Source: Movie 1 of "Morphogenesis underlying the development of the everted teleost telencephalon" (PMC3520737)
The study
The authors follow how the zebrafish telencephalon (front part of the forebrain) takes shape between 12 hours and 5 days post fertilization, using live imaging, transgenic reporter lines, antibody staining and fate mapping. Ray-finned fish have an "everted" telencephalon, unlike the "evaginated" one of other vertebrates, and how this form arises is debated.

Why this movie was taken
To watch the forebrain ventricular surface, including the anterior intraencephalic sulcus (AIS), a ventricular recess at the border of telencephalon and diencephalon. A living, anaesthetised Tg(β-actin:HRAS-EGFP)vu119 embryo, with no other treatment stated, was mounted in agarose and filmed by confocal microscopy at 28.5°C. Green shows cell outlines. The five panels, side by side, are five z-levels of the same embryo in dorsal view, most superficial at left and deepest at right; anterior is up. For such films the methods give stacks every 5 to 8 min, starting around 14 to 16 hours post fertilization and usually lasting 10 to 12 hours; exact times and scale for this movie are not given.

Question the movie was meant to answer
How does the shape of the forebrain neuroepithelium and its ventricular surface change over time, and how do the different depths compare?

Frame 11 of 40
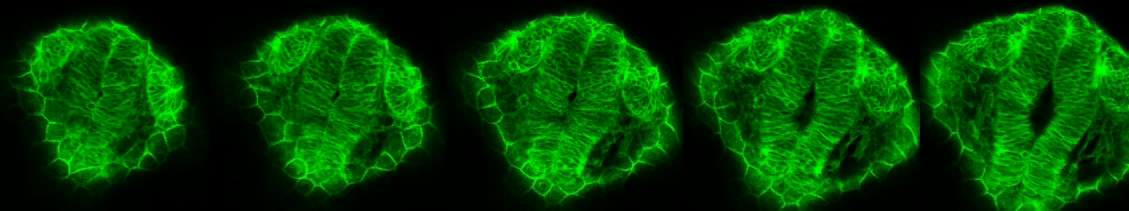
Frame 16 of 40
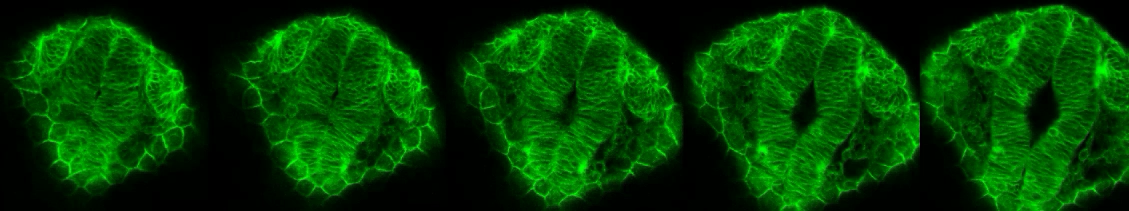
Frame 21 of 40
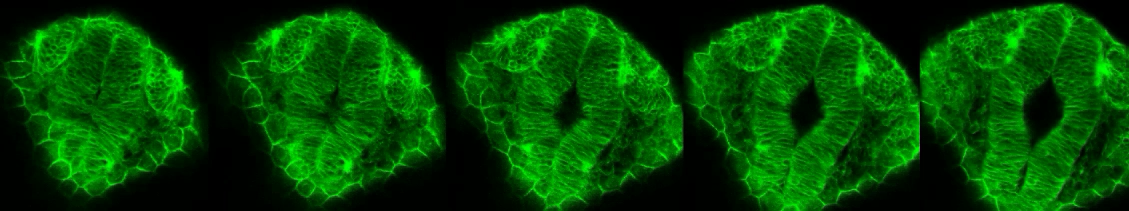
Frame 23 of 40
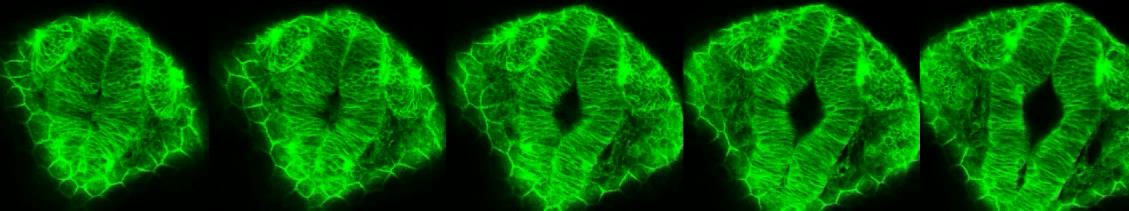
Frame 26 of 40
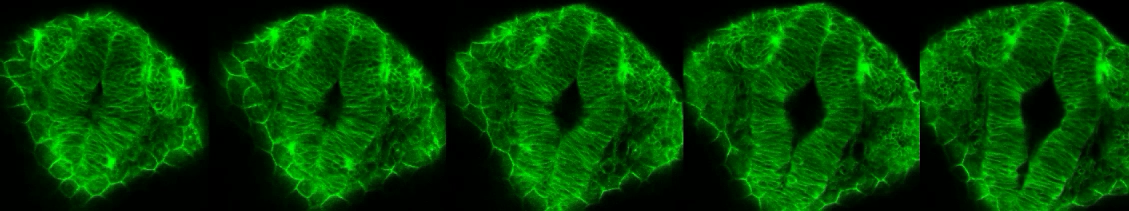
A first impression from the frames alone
A tuft of converging neuroepithelial cells seems to prefigure the later position of the recess corner. Seen: around frames 12-17 the cells in a short stretch of this wall have brighter, crowded apical ends and rounded profiles. The lumen edge there is still gently sloped, and its widest point lies farther back. By about frames 23-26 a sharper corner stands close to that stretch, with another bright profile beside it at frames 22-23. Known: apical narrowing can make hinges in neural epithelia. Inference: the hinge may be specified by local apical convergence before the wall visibly bends. That would argue against fluid simply pushing out a passive wall. The head rises about one level per nine frames, so the early tuft and later corner may be different tissue.

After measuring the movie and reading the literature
Bright cell cluster only weakly predicts brain fold
A bright cluster of cells lines one wall of the opening fish forebrain cavity before part of that stretch bends, but a corner already existed behind it, some of its cells are merely rounded (probably dividing), and this single movie cannot show that narrowing of the cells sets the fold.

What cannot be tested comes first: this is one embryo with a membrane label only, so cause, myosin activity and true cell identity through depth are out of reach, and the paper's two other movies are fixed later brains.

As the zebrafish forebrain cavity opens, each side wall folds outward into a corner, the anterior intraencephalic sulcus. The first reader saw a bright, crowded tuft on one wall and proposed that narrowing cell ends there set the corner in advance.

The tuft exists on 1 of 2 walls. Cells fan towards a bright patch at y about 98-104, 1.18-1.35 times the wall average in frames 10-17 after correcting for gain changes. A similar fan is visible by frames 5-9. Some outlines are rounded on three levels, as in dividing cells, but without a nuclear marker that is inference, and my ring detector found no reliable local enrichment.

Part of the claim survives. At the deepest level the tracked tuft is nearly straight until about frame 19, then reaches 36 degrees by frame 23 and about 70 by frames 39-40. The y=98-106 part later bends at 2 of 2 levels, although the adjoining y=94-102 part does so at 0 of 2.

The stronger inference is not supported. A corner stands behind the tuft from frame 1 and dominates curvature at frames 9-13. At frames 23-26 it still traces mostly to the tuft's rear edge. Across 36 overlapping stretches of both walls and two levels, 3 of 6 bright ones and 4 of 30 dim ones later bent by 15 degrees or more, with pooled rank correlation 0.17. That leans weakly the reader's way but is not predictive, and the windows are not independent.

Apical narrowing is unresolved. The deepest level shows none over the tuft (length ratio 0.99-1.19 through frame 24), but one level up neighbouring segments shorten to 0.87-0.97 by frames 18-24. This is against my reading, yet within tracking error; the control shows that only strong narrowing would be clear.

The likeliest account is fanned and rounded cells beside an existing corner that sharpens and shifts forward. Vertical slip or tilt could add to it.

The paper already reports outfolding before inflation, draws the fold in Figures 2 and 7, and states that cells at the corner must constrict apically. The idea is therefore theirs; what is left is an unproven timing detail.

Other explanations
1. Apical narrowing sets or aids the hinge (the first reader's; also asserted by the source paper), about 20%. For: brightness precedes local bending at z5 by about 8-10 frames; the y=98-106 stretch bends at 2 of 2 levels; slight z4 shortening from about frame 18. Against: no narrowing at z5 over y=98-110 (0.99-1.19); an older corner behind; low predictive value over 36 windows. The width test is too coarse to exclude mild narrowing. 
2. Different tissue entering the section by head rise or tilt, about 15%; it may also act together with the best explanation. For: z5 resembles z4 a few frames later, texture similarity in plane falls to 0.22-0.32 in 13 frames, left and right differ. Against: smooth frame-to-frame tracking (NCC 0.93-0.98), which cannot exclude slow slip. 
3. Pure display or exposure artefact, under 5%. For: gain varies. Against: patch persists after normalisation and at z4.

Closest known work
PMC3520737 (source; opened): nearest. Same movie; reports outfolding before inflation and proposes apical constriction at the AIS corner. Left as new: only a one-embryo timing of a bright patch and tissue-tracked bending, without proof of constriction. 
PMC6262868 (opened by passages): zebrafish midbrain-hindbrain boundary; basal constriction precedes apical expansion, inflation may help. Same principle (cell shape separable from inflation), different site and cell side. 
PMC10570144 (opened by passages): mitosis-linked apical area changes depend on tissue geometry in mouse, chick and human cells; relevant to rounded cells, different tissue. 
PMC5390081 (opened by passages): ZO-1 ventricle shape including AIS at 48 hpf; no early cell dynamics. 
PMC3898423 and PMC10659374 (abstracts only): eye evagination and earlier neurulation in zebrafish.

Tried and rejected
Structure-tensor fibre angles were too noisy. Patch tracks 21 px wide are too coarse for apical width; flow at 2, 3 and 5 px depth plus a synthetic control was used. Small-patch block matching gave inconsistent spacing. Maximum-curvature position jumps between two peaks at z5 frames 15 and 24 with threshold. The ring filter responded to fibre texture everywhere and could not count mitoses. My first statement that the z4 tuft hardly bends held only for the y=96-107 window; smaller windows showed that its rear part does bend, so it was withdrawn, as was the flat statement of no narrowing. Lumen segmentation is unreliable early at z4 and posteriorly late at z5. A search for myosin-phosphatase relaxation gave nothing relevant.

